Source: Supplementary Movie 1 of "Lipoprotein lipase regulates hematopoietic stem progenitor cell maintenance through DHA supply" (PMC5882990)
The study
The authors use zebrafish lacking apoc2 or lpl, two genes needed to break down triglycerides carried in the blood, and ask whether this breakdown matters for blood cell formation. Apoc2 is the cofactor that the enzyme Lpl needs to work.

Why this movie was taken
It is the wild-type (AB strain) half of a pair; the other movie shows an apoc2 mutant of the same age. A living, anaesthetised larva, 6.3 days post-fertilization, lies on its side in 1% low-melting agarose and is filmed in bright field on a Keyence BZ9000 microscope. There is no fluorescent marker or stain; the grey levels are transmitted light only. It is a single panel of the tail. The authors recorded blood flow in such videos, extracted three frames from each and counted blood cells by hand in the caudal vein. There are 30 frames; the frame interval and scale are not given, and no clock, scale bar or label is visible in the first and last frames.

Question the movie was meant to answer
How many blood cells are in the caudal vein of a normal larva at this age, for comparison with a mutant?

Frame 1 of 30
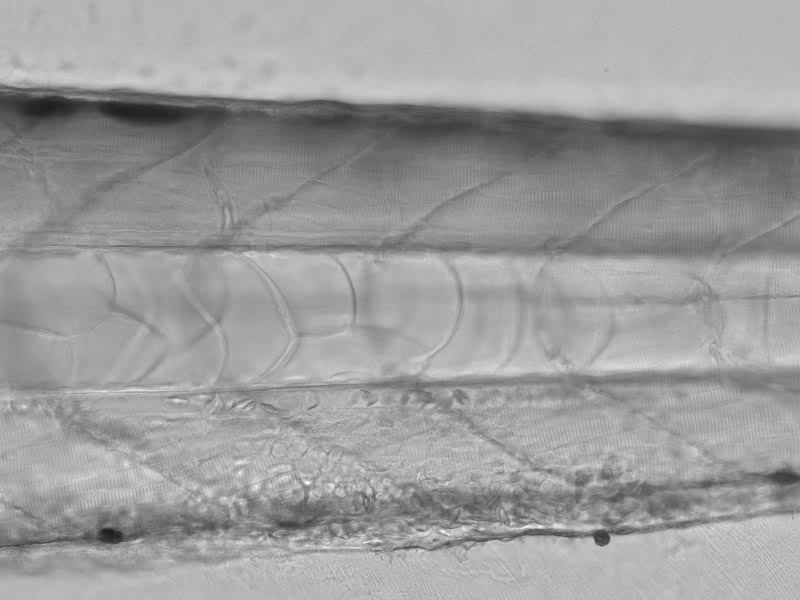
A wild-type zebrafish tail holds a blood loop and a blood-forming niche in one view. The heart drives nucleated, oval red cells tailward through the caudal artery just under the notochord, and the caudal vein returns them headward along the ventral side. Between the two lies the caudal hematopoietic tissue, which in other work supports stem and progenitor cells at this age. Lpl, with its cofactor Apoc2, normally breaks down triglyceride in circulating lipoproteins, releasing fatty acids to tissues. The experiment asks whether blood formation needs this, and this larva sets the normal count of cells in the vein.

The tail looks healthy: vacuolated cells fill the notochord, their curved membranes crossing it, and the muscle blocks keep regular striations between oblique myosepta. Oval cells line up beneath the notochord, as expected of red cells in the artery. Ventrally, many small, refractile cells crowd the niche and the vein, suggesting a well-stocked system. Without a marker, shape alone cannot separate blood cells in the lumen from progenitors or stroma outside it, especially toward the tail tip, where the vein's contents blur. Motion between frames should pick out the circulating cells; one frame cannot show flow.

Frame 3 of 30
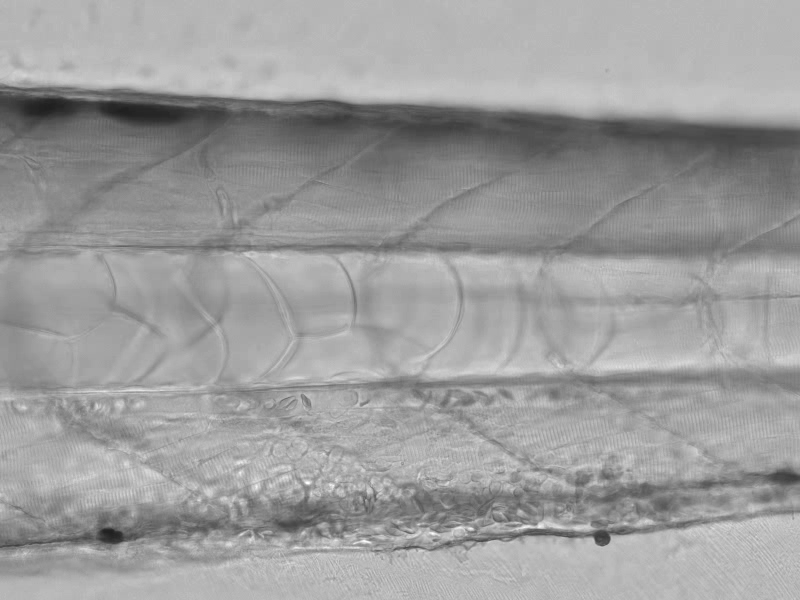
The heart is pushing red cells tailward through the caudal artery, and the direction can be read from the cells themselves. A lone oval beneath the notochord and the slanted ovals behind it keep their order and move tailward by about one cell length in the first frame and nearly one and a half in the second. The gain in speed is shared along the artery, so it probably marks rising pressure within a heartbeat rather than one cell drifting.

Blood also reaches the muscle through intersegmental vessels. Slender cells in the narrow channel dorsal to the notochord edge dorsally, away from the artery, while cells in a vessel crossing the notochord farther tailward edge ventrally. The first is probably an arterial branch and the second a venous one. The elongated outlines fit red cells passing roughly in single file.

Motion now separates vein from niche. Along the ventral edge the oval cells slide headward together by about a third of a cell length per frame, an orderly return far slower than the arterial flow. The rounded cluster just dorsal to them keeps its pattern. It is probably resident hematopoietic or stromal tissue, so counting it as venous blood would inflate the wild-type number.

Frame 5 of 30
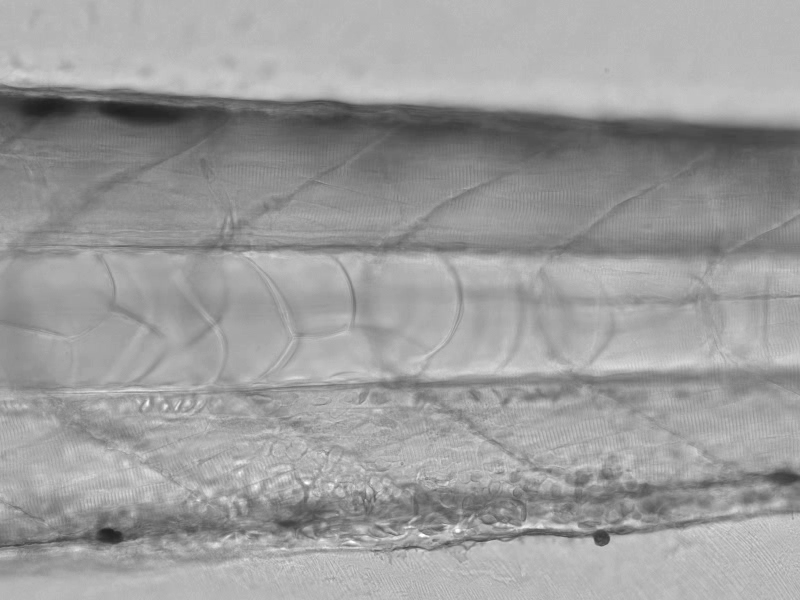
Red cells are being driven down the artery faster than before, at about one and a half to nearly two cell lengths per frame, which fits the peak of a pulse. Scattered cells give way to a compact, evenly spaced row near the headward end, with a sparse stretch just tailward of it. The cell count in any arterial segment therefore swings from frame to frame as uneven trains pass, a good reason to average several frames.

The intersegmental vessels carry cells more slowly and in opposite directions. A refractile cell in a vessel crossing the notochord slips ventrally to the notochord's lower edge over two frames and then disappears past it, as expected of a red cell draining toward the vein. In the vessel farther headward, slender cells dorsal to the notochord climb dorsally.

In the vein, the packed ovals near mid-tail slide headward together, and a rounded group enclosed by an upright cell at its tailward end becomes distinct as it moves with them. The dorsal cluster still holds its pattern. This strengthens the split between moving venous blood and resident niche, but overlapping cells still prevent an exact count.

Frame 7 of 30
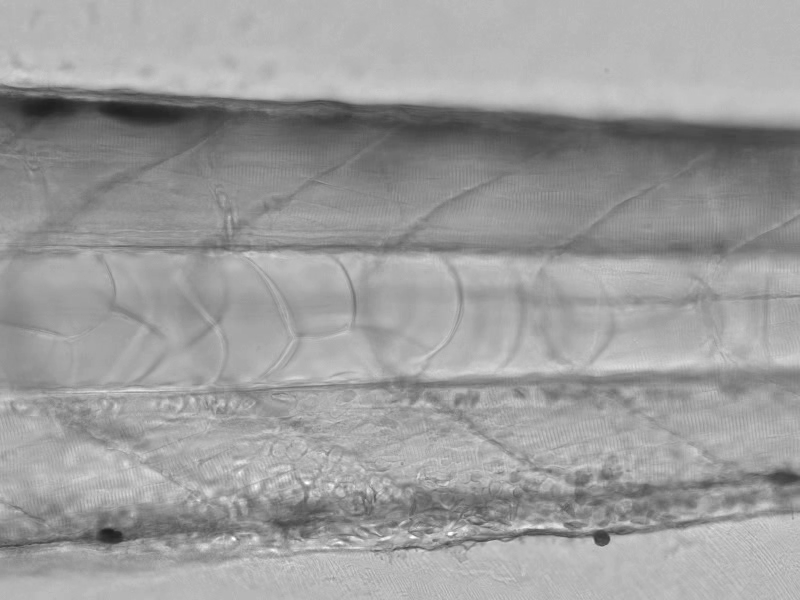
The heart's push is easing: red cells still stream tailward in the artery, but their steps shorten from nearly one and a half cell lengths to little more than one. The evenly spaced headward row extends farther tailward because the row itself has travelled, keeping its spacing.

Venous red cells keep sliding headward, and the niche is now easier to tell from passing blood in the more tailward tissue. The rounded, dense cells just dorsal to the vein, next to the ventral end of a myoseptum, hold their places while cells in the lumen below them pass. They are probably hematopoietic or stromal cells, although a blood cell lodged in a side channel could look the same. The rounded group in the mid-tail vein moves headward as a unit and loosens on the way, so it is a temporary pack of circulating cells.

In the intersegmental vessel dorsal to the notochord, slender cells climb by a little under one cell length per frame, slower than arterial flow. In the tailmost intersegmental vessel, blood that has reached the notochord's dorsal edge takes a side route: a cell leaves it and travels headward along that edge in a narrow connecting vessel.

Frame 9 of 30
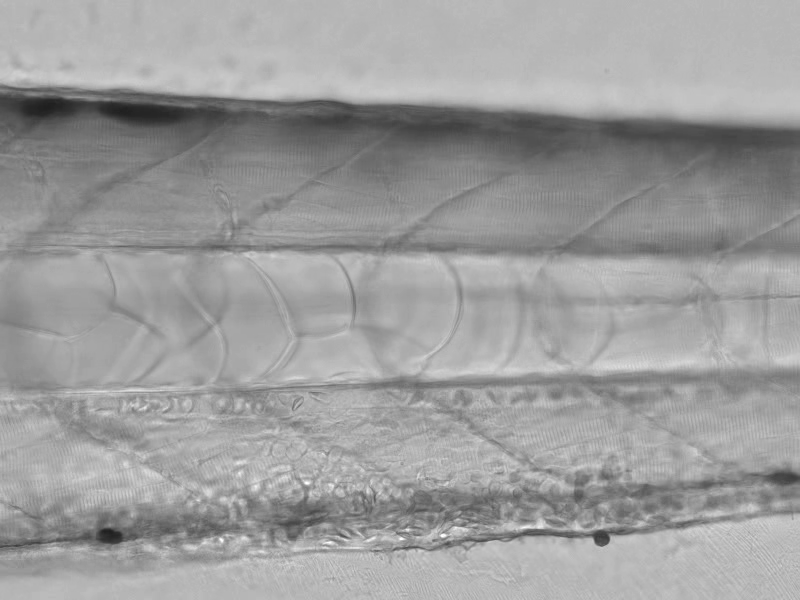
The heart delivers a new surge: red cells in the artery advance by little more than one cell length in the first frame and nearly two in the second. The compact headward row has become two groups separated by a short gap, both of them moving tailward, while farther tailward a more regular string runs under the notochord. The mid-tail stretch ahead of these groups stays sparse. The vessel wall and a few single cells there are sharp, so this is a real gap in the train, and the oncoming cells are starting to close it.

In the more tailward vein, rounded cells slide headward beneath the dense clusters at the myoseptum, which again hold their places. The round outlines dorsal to the mid-tail vein also persist, further supporting resident niche cells.

In the intersegmental vessel dorsal to the notochord, cells form a longer file that climbs dorsally, consistent with confined passage through an arterial branch. The cell in the connecting vessel along the notochord's dorsal edge continues headward at about the same slow pace.

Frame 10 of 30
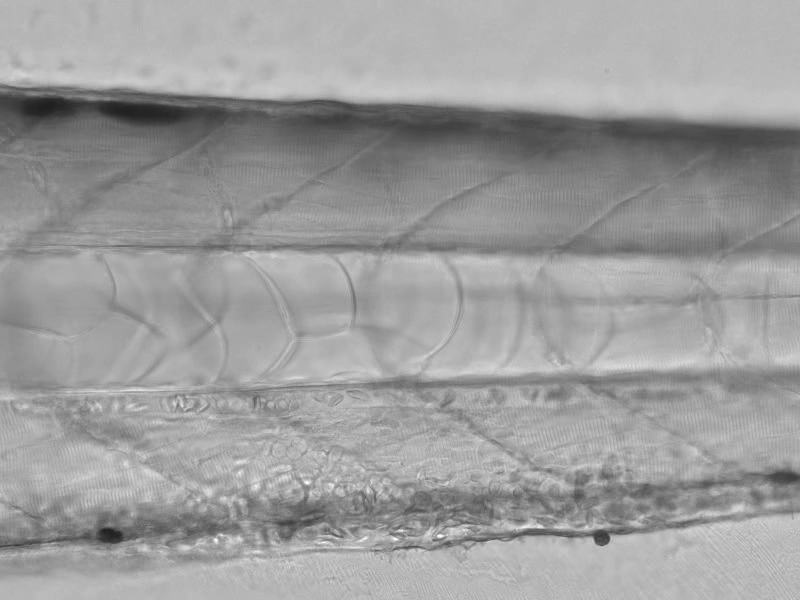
Red cells in the tailward vein move headward by only about a third of a cell length in this single frame, while arterial cells, at the height of a pulse, move nearly two. The venous cells change outline as they go: some rounded profiles become less distinct and one slender cell stands almost upright, yet the dense clusters at the myoseptum keep their shape and position. Zebrafish red cells are flattened ovals, so the round and slender profiles are probably the same cell type seen face-on and edge-on as it tumbles. Shape alone should therefore not exclude a cell from the venous count.

The artery's more tailward string loses its even spacing: a few separate cells now precede a blurred, elongated stretch. This supports uneven delivery, though fast movement during exposure or poor focus could cause the blur.

In the intersegmental vessels, the file dorsal to the notochord keeps climbing, and a refractile cell in a more tailward vessel comes closer to the notochord's ventral edge, as expected if that vessel drains. The cell in the connecting vessel along the notochord's dorsal edge moves on headward.

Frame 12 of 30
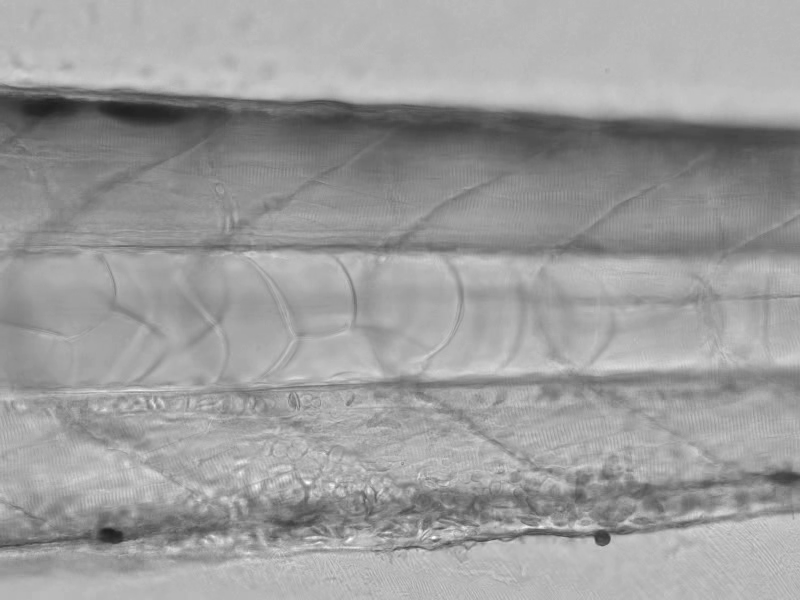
Red cells pass slowly enough through the narrow intersegmental vessels that their opposite directions are plain. Dorsal to the notochord, an oval profile climbs away from it with slender cells behind, as expected if this vessel carries arterial blood dorsally. In a more tailward vessel, refractile profiles near the notochord's ventral edge shift ventrally and fade, draining toward the vein. The cell in the connecting vessel along the notochord's dorsal edge is now approaching the top of that draining vessel.

In the artery, the push is easing again, with steps falling from about one and a half cell lengths to little more than one. The headward clusters move tailward with their order kept and become a more even row ending in one upright oval cell, with a lone cell ahead of it. Farther tailward, the artery ends the interval with fewer distinct cells, again consistent with uneven delivery.

In the tailward vein, cells slide headward and a tight rounded group forms near the ventral wall, while the clusters at the myoseptum stay put. The group moves with the blood, so it belongs to the circulation, but its overlaps make a single-frame count uncertain.

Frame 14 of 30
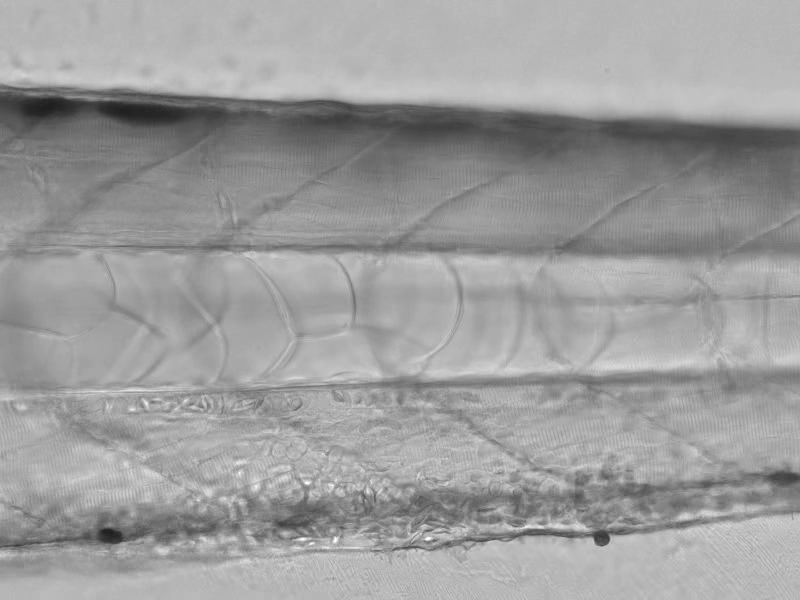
Red cells are being carried tailward in the artery through the slow part of the pulse and into the next rise: steps are about one cell length in the first frame and nearly one and a half in the second. The upright oval at the end of the headward row and the lone cell ahead of it both shift tailward by similar amounts, and a short file of cells now occupies the formerly sparse stretch, with a cell-free gap behind it. The gap between trains has therefore moved along with the blood.

In the intersegmental vessel dorsal to the notochord, the leading oval profile is lost while the slender cells behind it sit more dorsally, supporting dorsal flow. In the tailmost vessel an elongated cell appears across the notochord's ventral edge while another, near the dorsal edge, moves farther dorsally, so cells are probably entering here from the artery. The cell in the connecting vessel reaches the top of the neighbouring draining vessel.

The tight rounded group in the tailward vein loosens as it moves headward while the myoseptal clusters persist, supporting its reading as passing blood.

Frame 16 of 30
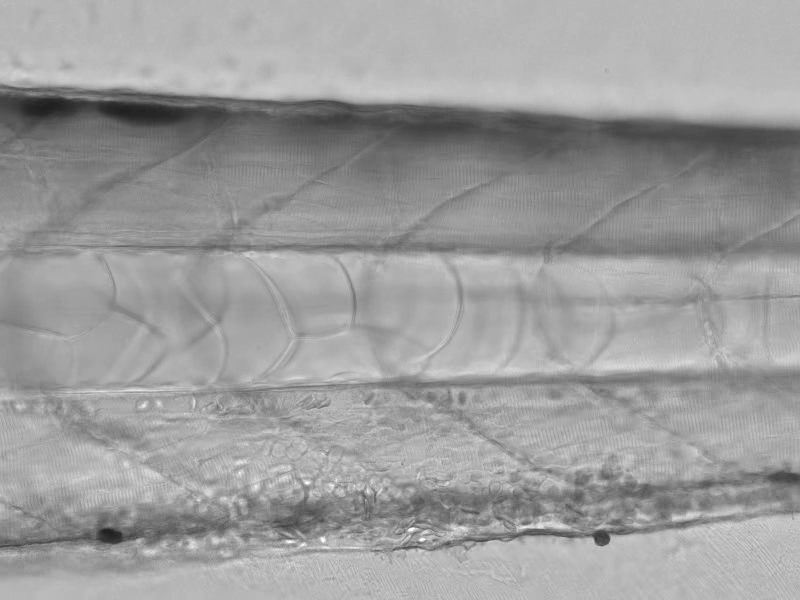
The heart is at the strong phase of its pulse and drives red cells tailward by about one and a half to two cell lengths per frame. The lone cell at the head of the compact row, the overlapping pair behind it and the short file ahead shift in the same direction by similar amounts and keep their order. The headward row meanwhile loosens and a new gap opens within it, so spacing can change during transport as well as at delivery.

One small circuit through the muscle can now be followed. In the tailmost intersegmental vessel, the elongated cell no longer bridges the notochord's ventral edge and oval profiles become distinct more dorsally, showing entry from the artery. The cell that crossed headward along the notochord's dorsal edge turns ventrally into the neighbouring vessel, which drains. The connecting vessel thus lets blood pass from an arterial branch to a venous one without going on to the dorsal side of the tail. The headward vessel's slender cells thin out dorsal to the notochord, so that branch is receiving fewer cells.

Venous cells keep sliding headward beside the unchanged myoseptal clusters.

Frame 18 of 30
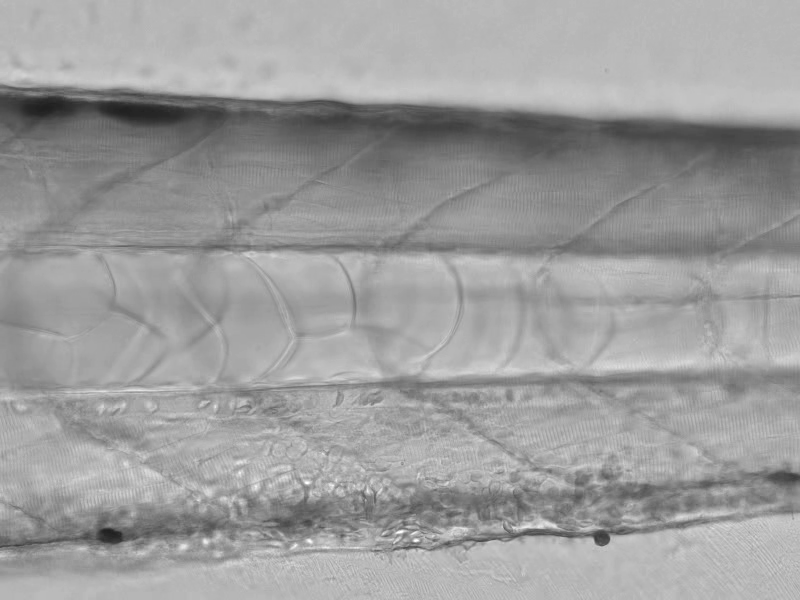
The heart is still driving red cells tailward in the artery, and coherent transport shows along most of its length. The headward pair, an upright oval and an overlapping group advance by about one to two cell lengths per frame and keep their order. The dark file ahead of them gains cells and moves farther tailward. Steps are shorter in the second frame, as the pulse ebbs.

The intersegmental vessels do not all flow the same way. In the one just headward of the tailmost vessel, the dark elongated cell that came across from its neighbour shifts ventrally from the notochord's dorsal edge in both frames, draining toward the vein. In the tailmost vessel a file of ovals continues to occupy the stretch across the notochord, fed from the artery. Between the artery and the mid-tail vein, pale outlines begin to spread downward through two curved side channels, probably branches of another draining vessel that join the vein through the niche.

In the vein, an elongated cell by the ventral wall, which had been rolling headward with its neighbours, has stalled while they move on. Friction or adhesion at the wall could explain this, so stillness alone does not mark a cell as niche.

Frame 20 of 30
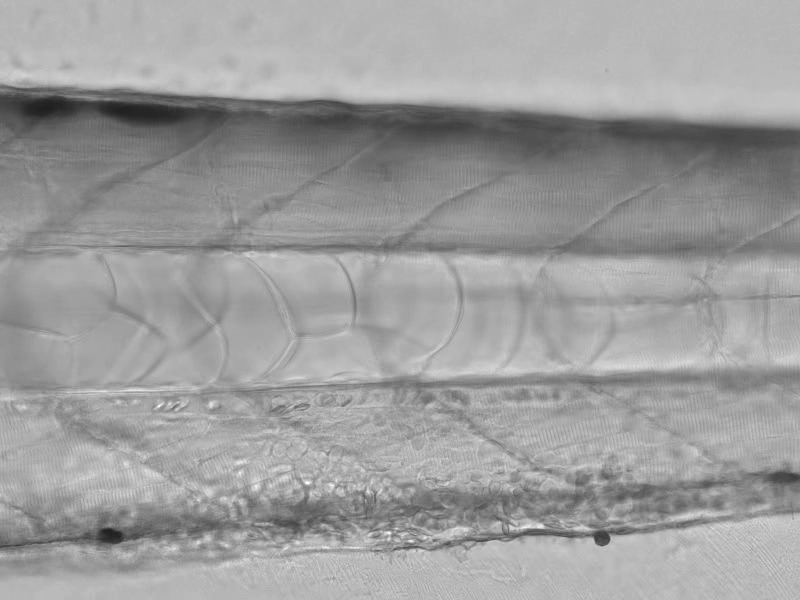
The heart keeps driving red cells tailward in the artery, passing from the weak to the stronger phase of its pulse: steps are about one cell length in the first frame and one and a half in the second. The lone cell behind the dark headward group, the close-packed trio following it and an upright cell farther tailward all move this way and keep their order. The slow steps seen so far recur every five or six frames, as expected of a heartbeat.

In the vein, the refractile ovals by the ventral wall and the darker upright profiles just dorsal to them continue to slide headward at about a quarter of the arterial speed. Such slow cells will be counted repeatedly if the chosen frames lie close together. The elongated wall-side cell turns more upright while staying nearly in place.

In the vessel just headward of the tailmost intersegmental vessel, the draining cell again shifts ventrally and fades as it crosses the notochord. A second cell has left the tailmost vessel and follows the connecting vessel headward along the notochord's dorsal edge, so that route is used repeatedly.

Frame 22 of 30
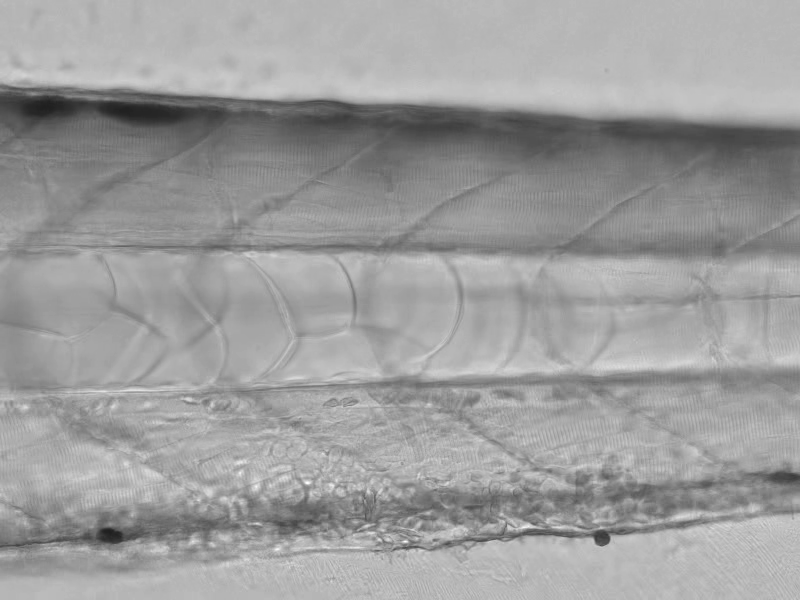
The heart's pulse moves the blood along the visible artery almost as one column. The close-packed trio and the pair ahead of it both travel tailward and keep nearly the same gap between them, while the dark groups farther along shift by similar amounts. All of these steps are shorter in the second frame, so the slowing is shared by the column rather than peculiar to one cell, and it falls where the recurring rhythm predicts the ebb of a beat. The trio's cells overlap more by the end, probably through tumbling, so their outlines become harder to count even though the group stays together.

In the vein, the blood goes on moving headward at about a third of a cell length per frame, with little sign of the arterial slowing. The elongated wall-side cell stays in place and broadens into a rounder outline, so it has turned rather than left. Upright ovals just dorsal to the moving cells do not shift, like the unchanged myoseptal clusters. They are probably niche cells, although blood held in a side channel could look the same.

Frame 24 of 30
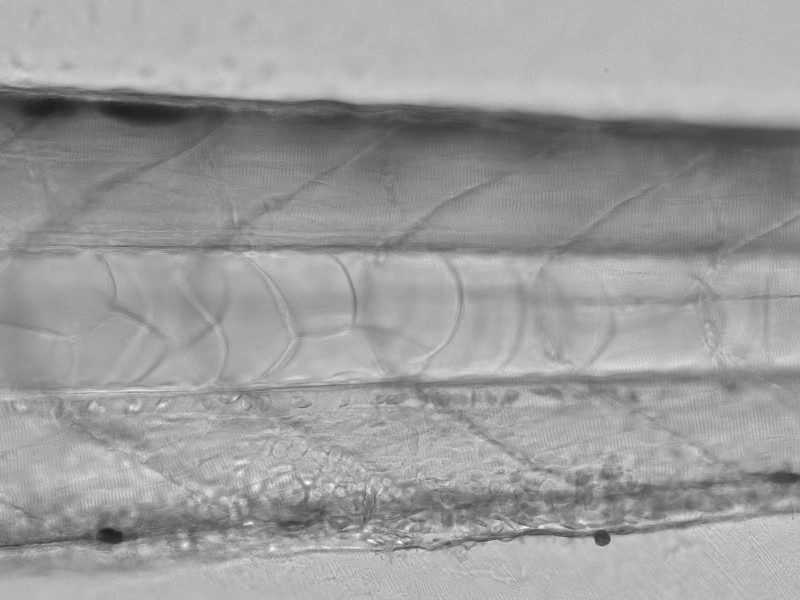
The heart is in the weak phase of its pulse: arterial red cells still move tailward, but by only about one cell length per frame, the slowest steps so far. The pair followed earlier keeps its order while the dark groups farther along slow slightly more in the second frame. This ebb comes five or six frames after the last, in step with the rhythm seen before. Headward, the close-packed trio can no longer be picked out securely, and more widely spaced cells lie behind the pair.

In the intersegmental vessel crossing the notochord just headward of the tailmost one, the draining cell becomes clear again and nears the notochord's ventral edge, on its way toward the vein. In one of the side channels between artery and mid-tail vein, pale elongated outlines slide ventrally, so another draining vessel feeds the vein through the niche.

The vein's wall-side ovals and two dark upright profiles just dorsal to them belong to blood that keeps moving headward. The slender upright profiles at mid-tail and the myoseptal clusters hold their places; they are probably not free-flowing blood and could inflate a single-frame count.

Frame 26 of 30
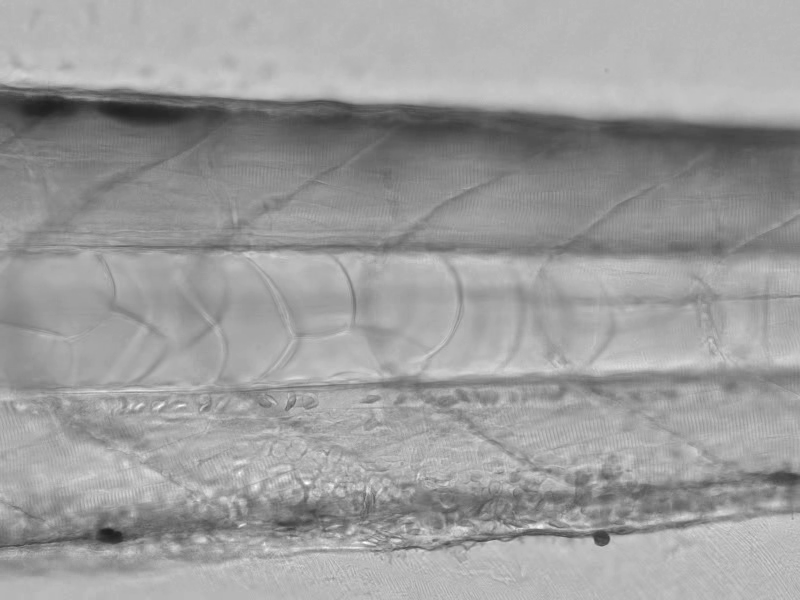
The heart drives the arterial column faster in the second half of this interval, on the rising phase of the beat that follows the last ebb. A lone oval red cell in mid-artery, two cells behind it and the dark group farther tailward all lengthen their steps, the dark group from about one cell length to nearly one and a half and the lone oval by more, keeping their order. Because the column gains speed together, cell-to-cell drift is an unlikely cause. A close-set row of cells enters behind them, so the headward artery fills while a gap remains around the lone cell.

In the intersegmental vessel just headward of the tailmost one, the refractile cell at the notochord's ventral edge shifts ventrally again, still draining. In the tailmost vessel a file of ovals climbs dorsally, fed by the artery.

The vein shows no matching surge: its cells keep sliding headward at nearly the same slow pace, probably because capillary resistance and vessel compliance damp the pulse. The slender upright profiles and myoseptal clusters stay put, supporting their exclusion from circulating counts.

